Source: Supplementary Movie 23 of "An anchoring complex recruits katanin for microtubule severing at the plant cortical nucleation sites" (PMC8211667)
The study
The authors film microtubules at the cortex of living Arabidopsis cells, in wild type and in mutants. They study the proteins Msd1 and Wdr8 and the microtubule-severing enzyme katanin. In these cells new (daughter) microtubules mostly form from nucleation complexes sitting on existing (mother) microtubules, often as branches.

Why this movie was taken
It shows a wdr8 ktn1 double mutant, lacking Wdr8 and the catalytic p60 subunit of katanin, for comparison with the single mutants. Green is mCherry-TUB6 (microtubules); magenta is MZT1-GFP (a component of the γ-tubulin nucleation complex). Single panel, spinning-disk confocal, cotyledon pavement cell. One frame every 2.5 s; printed clock from -30 to 145 s. Scale bar 2 µm. The authors' arrowheads mark the position followed for MZT1 (closed, present; open, absent); yellow and white arrows mark the plus and minus ends of a daughter microtubule.

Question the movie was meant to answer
In cells lacking both proteins, how do a daughter microtubule and the MZT1 signal at its nucleation site behave over time?

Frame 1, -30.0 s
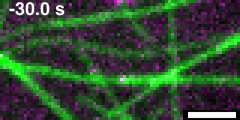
The cortex of this pavement cell carries a sparse, non-centrosomal microtubule array that renews itself by building new microtubules on old ones. γ-Tubulin ring complexes, reported here by MZT1-GFP, dock on the side of a mother microtubule and template a daughter, whose plus end grows away while its minus end stays capped at the complex. In wild-type plants, katanin is known to cut many daughters free near that site, after which the complex usually leaves the mother. Msd1 and Wdr8 are thought to stabilise the daughter's attachment to its nucleation complex. This cell lacks both Wdr8 and katanin's catalytic subunit, so the test is whether a daughter that cannot be severed stays anchored, or whether it and MZT1 come off by another route.

At −30 s the array is already established: mCherry-TUB6 shows strong strands, probably bundles, and fainter ones, likely single microtubules, meeting and crossing at several angles. A compact MZT1 spot sits on the central strand, with a weaker one beside it, so complexes can still associate with microtubules in the mutant. At the brightest junction, MZT1 forms no distinct focus, so that junction may be a simple crossover or bundling. No arrowheads are shown yet, and one frame cannot identify which branches are daughters.

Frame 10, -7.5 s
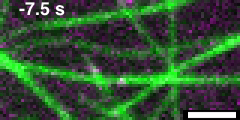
Microtubules in this mutant cortex keep growing while the nucleation complexes hold their places. A faint microtubule running obliquely from the upper strand lengthens by roughly 1 µm, reaching the neighbouring vertical microtubule by about −15 to −10 s. That is around 3 µm/min, a typical plus-end growth rate, so its advancing tip is probably its plus end. Along the diagonal below the bright junction, tubulin signal also strengthens progressively away from the junction, most likely because another microtubule is growing along an existing one and bundling with it.

The main MZT1 spot stays on the central strand throughout, too long for a chance encounter with a diffusing complex. Tubulin is somewhat stronger on one side of it, which could mean a daughter already lies parallel to its mother, but no clear branch emerges there. The second MZT1 signal also persists, now brighter and alongside a short oblique microtubule; whether it nucleated that microtubule cannot be told. Neither complex has left.

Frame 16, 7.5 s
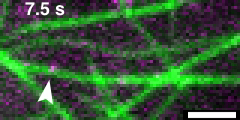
A new nucleation complex docks on an existing microtubule, so recruitment still works without Wdr8 and katanin. MZT1 gathers on the central strand, a little beyond where it leaves the thick bundle. It is weak at −2.5 s, a distinct focus by 0 s (closed arrowhead), and still in place at 7.5 s. Staying put for about 10 s suggests γ-tubulin complexes bound to the lattice rather than drifting past. No daughter is visible yet: either the complex has not begun nucleating, or its microtubule is too short or too closely aligned with the mother to resolve. This newcomer, not the older spot on the same strand, is the site being followed; the older one persists but looks weaker.

Nearby, the vertical microtubule disappears below the bright junction by about 2.5 s, and its upper part becomes fainter and shorter. It is probably depolymerising from its lower end, so turnover continues without katanin severing.

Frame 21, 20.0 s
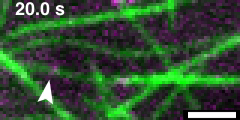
A microtubule in the central strand undergoes rapid loss, yet the newly docked MZT1 complex outlasts it. Tubulin fades first between the thick bundle and the new complex at about 10-12.5 s, then progressively past it. By 20 s the loss has nearly reached the older MZT1 spot, about 3 µm from the new one. About 20 µm/min in one direction suggests a plus end shrinking after catastrophe; plus ends in ktn1 cells are known to shrink at about 17 µm/min [PMC5443160]. This turnover needs no severing.

The followed MZT1 spot persists, though weaker at 20 s, on a faint remaining filament. This could be a surviving mother, previously bundled with the lost microtubule, or include a young daughter; no separate branch is resolved.

Tubulin stays strong on the far side of the older MZT1 spot, which fits a microtubule whose minus end lies there. Beyond the bright junction the same strand is gaining tubulin, its brighter part advancing outward at roughly 5-6 µm/min, so another plus end there is probably growing away. The vertical microtubule, nearly gone by 15 s, also extends again from the upper strand, and a faint one lengthens below the bright junction.

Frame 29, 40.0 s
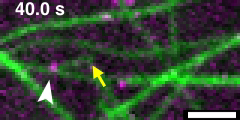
The complex that docked at about 0 s has now nucleated a daughter. From about 22.5-25 s a short microtubule extends from the MZT1 spot, at first close along the mother's track, and its plus end (yellow arrow from 30 s) advances some 0.8 µm between 30 and 40 s, or 4-5 µm/min. Extrapolating back puts the start of growth near 15-20 s, so the complex probably sat on the mother for a while before it fired. By 35-40 s the daughter diverges at a shallow angle from a faint filament that continues along the old track. That filament is most likely the mother, surviving after its bundled neighbour was lost. Branched nucleation therefore works without Wdr8 and katanin.

MZT1 at the base stays in place and strengthens as the daughter grows, probably still capping its minus end; no detachment is seen. The MZT1 focus on the nearby short oblique microtubule is clear until about 32.5 s and is then covered by the arrow, so its state at 40 s cannot be read.

The older MZT1 spot on the central strand holds its place while brighter tubulin beside it retreats toward the bright junction at about 5 µm/min, leaving a fainter filament. That is slow for plus-end catastrophe, so it may be the trailing minus end of a microtubule whose plus end grew outward; the complex itself does not follow.

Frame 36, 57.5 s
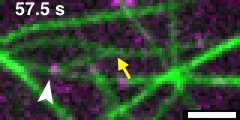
The daughter keeps growing from an anchored nucleation complex, and its plus end meets a neighbouring microtubule. Its tip (yellow arrow) advances about 1.1 µm in 17.5 s, close to 4 µm/min. It reaches the faint oblique microtubule at around 50 s, then tubulin strengthens along that track just behind the arrow. The daughter may have turned to follow its neighbour and bundled with it, as plant microtubules commonly do after shallow-angle contacts; a low-angle crossover would also give a short overlap like this.

MZT1 stays at the base at about the strength it had at 40 s, and the faint daughter still traces back to it. About 40 s after growth probably began, there is thus no sign of minus-end release. Without katanin, severing is not expected here, but release by another route remains possible.

The MZT1 focus on the short oblique microtubule is readable again by 45 s, at the place it has occupied since the start, so that complex has probably stayed put. Another MZT1 focus gathers from about 47.5-50 s on the far side of the vertical microtubule, on the faint neighbour's outer part; no new microtubule is resolved from it. On the central strand, the trailing edge of brighter tubulin passes the bright junction and continues outward at about 5 µm/min, as expected if that microtubule is treadmilling.

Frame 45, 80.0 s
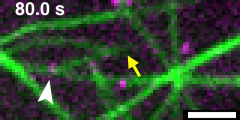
The daughter stays attached to its nucleation complex while the microtubule track beyond its plus end collapses. Tubulin on the neighbour the daughter had met is lost first beyond the vertical microtubule at about 67.5 s. The loss passes the vertical at 70-72.5 s and reaches just beyond the contact by 80 s, about 4 µm in all. At nearly 20 µm/min this is probably catastrophe and rapid plus-end shrinkage, which again needs no severing.

The daughter's marked tip (yellow arrow) stays put until 77.5 s, then lies about 0.4 µm farther at 80 s, as its neighbour shrinks past. The daughter may have paused, or its tip was hidden against the neighbour until that shrank, so 80 s gives an end position rather than a reliable growth rate.

MZT1 flickers at the base but remains there at 80 s, with the faint daughter still tracing back to it. More than 60 s after growth probably began, neither minus-end release nor complex departure is visible.

The MZT1 focus beyond the vertical microtubule weakens by 62.5-65 s, and a stronger one stands about 0.6 µm nearer the vertical by 67.5 s, just as the collapse begins. The complex may have shifted with the shrinking microtubule, or a new one may have gathered. It persists after tubulin there is gone.

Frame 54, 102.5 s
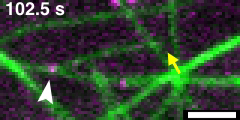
The daughter keeps polymerising from an anchored minus end, now resolved alone from the MZT1 spot to its tip. The neighbour it had met keeps shrinking back past it at roughly 15 µm/min and is gone by about 95 s. The daughter survives on a nearly straight course, so its earlier contact now looks more like a shallow crossover than a lasting turn and bundling.

Its plus end (yellow arrow) advances about 1.7 µm in 22.5 s, or 4-5 µm/min, so it did not stall for long. It meets the diagonal microtubule, which already runs down to the bright junction, at about 95 s. Its marked tip then keeps to the daughter's line instead of turning down the diagonal, so it is most likely crossing.

The upper strand thins progressively from one end after about 87.5 s, probably by losing one bundled microtubule. The MZT1 focus beside the vertical microtubule fades at 100 s and is gone by 102.5 s, whereas the daughter's complex stays, over 80 s after growth probably began, with no visible minus-end release.

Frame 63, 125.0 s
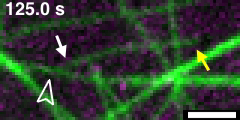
The daughter has now lost its anchor, although this cell has no katanin to cut it. MZT1 flickers at the base but is still clear at 120 s. At 122.5 s it is gone (open arrowhead), while the daughter's tubulin still reaches the site. By 125 s the minus end (white arrow) has drawn back roughly 0.5-0.8 µm along the daughter's path. The complex therefore disappears first, by one frame, and no MZT1 focus rides on the retreating end. The mother still runs past the empty site, so its loss did not cause the release. Most likely the complex uncapped the daughter and left, letting its minus end shorten; without Wdr8, that attachment was probably weaker. In other work, loss of Msd1-Wdr8 lets daughters' minus ends come off easily even without katanin activity [PMC10095862]. The movie does not show whether the daughter's hold had already broken when the complex left.

Release comes over 100 s after growth probably began. Meanwhile the plus end (yellow arrow) advances about 1.2 µm, near 3 µm/min, crossing both the diagonal and vertical microtubules.

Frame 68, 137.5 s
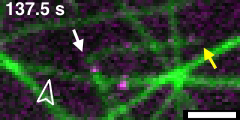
The release is now confirmed: MZT1 does not return to the old site during these 12.5 s, and the daughter survives without its nucleation complex. Its minus end (white arrow) shortens by about another 0.5 µm between 125 and 127.5 s, above 10 µm/min, then slows and is nearly still from about 130-132.5 s. That burst is unusual: minus ends in ktn1 cells are reported to shrink at only about 1.4 µm/min [PMC5443160]. It fits an end that has just been uncapped. Something may now be stabilising it, but no MZT1 focus marks that end.

The plus end (yellow arrow) adds about 0.3 µm by 130-132.5 s, then stalls close to the thick bundle, perhaps impeded by it. Loss behind exceeds growth ahead, so the daughter moves forward by treadmilling but shortens overall.

Near the stalled minus end, MZT1 brightens at the upper end of the short oblique microtubule by 135-137.5 s, where a complex has flickered throughout; the older central spot is also bright. Complexes elsewhere are therefore still held on microtubules at this point.

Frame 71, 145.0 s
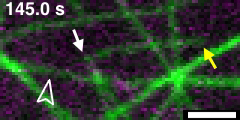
The freed daughter persists without its nucleation complex, and both ends appear paused. Its minus end (white arrow) hardly moves, and faint tubulin still reaches the plus end (yellow arrow) near the thick bundle. The old site on the mother remains without MZT1 (open arrowhead), so more than 20 s after its loss neither return nor renewed nucleation is seen. What now protects the uncapped minus end is unknown.

The older central MZT1 spot, compact for most of the movie, dims at 140 s and spreads obliquely by 142.5-145 s. At the same moment tubulin between it and the bright junction collapses. This ends a loss that has run inward along the strand from beyond the junction at roughly 20 µm/min. A plus end has probably shrunk right back to the complex that held its minus end, loosening or displacing it; slight defocus could add to the blur. MZT1 on the short oblique microtubule also fades, as it has before.

Overall, this daughter stayed anchored for over 100 s, then lost MZT1 and its anchor without katanin severing; judging whether Wdr8 loss promotes this requires the single mutants.

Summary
Cortical microtubules in this pavement cell renew themselves: γ-tubulin complexes dock on mother microtubules, nucleate daughters and hold their minus ends, while plus ends grow and shrink. All of this continues without Wdr8 and katanin. At about 0 s an MZT1-marked complex docked on the central strand. It outlasted the rapid loss of a microtubule there at 10-20 s, probably because the mother survived from a former bundle. A daughter became visible at about 22.5-25 s along the mother's track and then branched at a shallow angle; its growth probably began near 15-20 s. Its plus end advanced at roughly 3-5 µm/min and crossed several neighbours; an apparent stop from 57.5 to 77.5 s may reflect a tip hidden against a neighbour, which then collapsed. MZT1 flickered but stayed at the base until 120 s. At 122.5 s MZT1 was gone while the daughter still reached the site; by 125 s the minus end was retreating. It lost about 1.3 µm in a burst, then almost stopped by 130-132.5 s. The plus end stalled near a thick bundle, and the freed daughter persisted to 145 s.

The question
For this event the answer is clear. The daughter stays attached to an MZT1-positive site for over 100 s (57.5 s shows both). MZT1 then disappears, and within one frame (2.5 s) the minus end leaves the site. By 145 s it has retreated farther and MZT1 has not returned. With katanin's catalytic subunit absent, and with the complex lost before the end retreats, this is probably minus-end release from the complex rather than severing. It fits other work: daughters in katanin mutants stay attached with their complexes, whereas without Msd1-Wdr8 minus ends come off easily even without katanin activity [PMC10095862]. For double-mutant cells in general the answer from this movie is only partial: this is one daughter, and Wdr8's contribution needs the ktn1 and wdr8 single mutants.

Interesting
1. The complex probably waited 15-20 s between docking and nucleating, which could mean an activation step. Confidence is low to moderate, since a short daughter could hide along the mother. Measuring many docking-to-growth intervals with faster, higher-resolution imaging, in wild type and mutants, would test this.

2. The freed minus end shortened at over 10 µm/min between 122.5 and about 127.5 s, far above the 1.4 µm/min reported for minus ends in ktn1 cells [PMC5443160], then nearly stopped without visible MZT1. A stabiliser such as SPIRAL2, which tracks plant minus ends and slows their loss [PMC10980340], might have arrived. The slowing is fairly secure; the cause is a guess. Co-imaging labelled SPIRAL2, and repeating in a spiral2 background, would test it.

3. The older MZT1 spot stayed on the central strand from −30 s, then dimmed and spread at 140-145 s. A loss of tubulin running inward at about 20 µm/min reached it at about 142.5 s. Its dwell may depend on the microtubule it holds. The coincidence is measured, but confidence in the cause is low, because this is one case and defocus could contribute. Cutting daughters by laser close to docked complexes and timing MZT1 loss, against uncut controls, would test it.

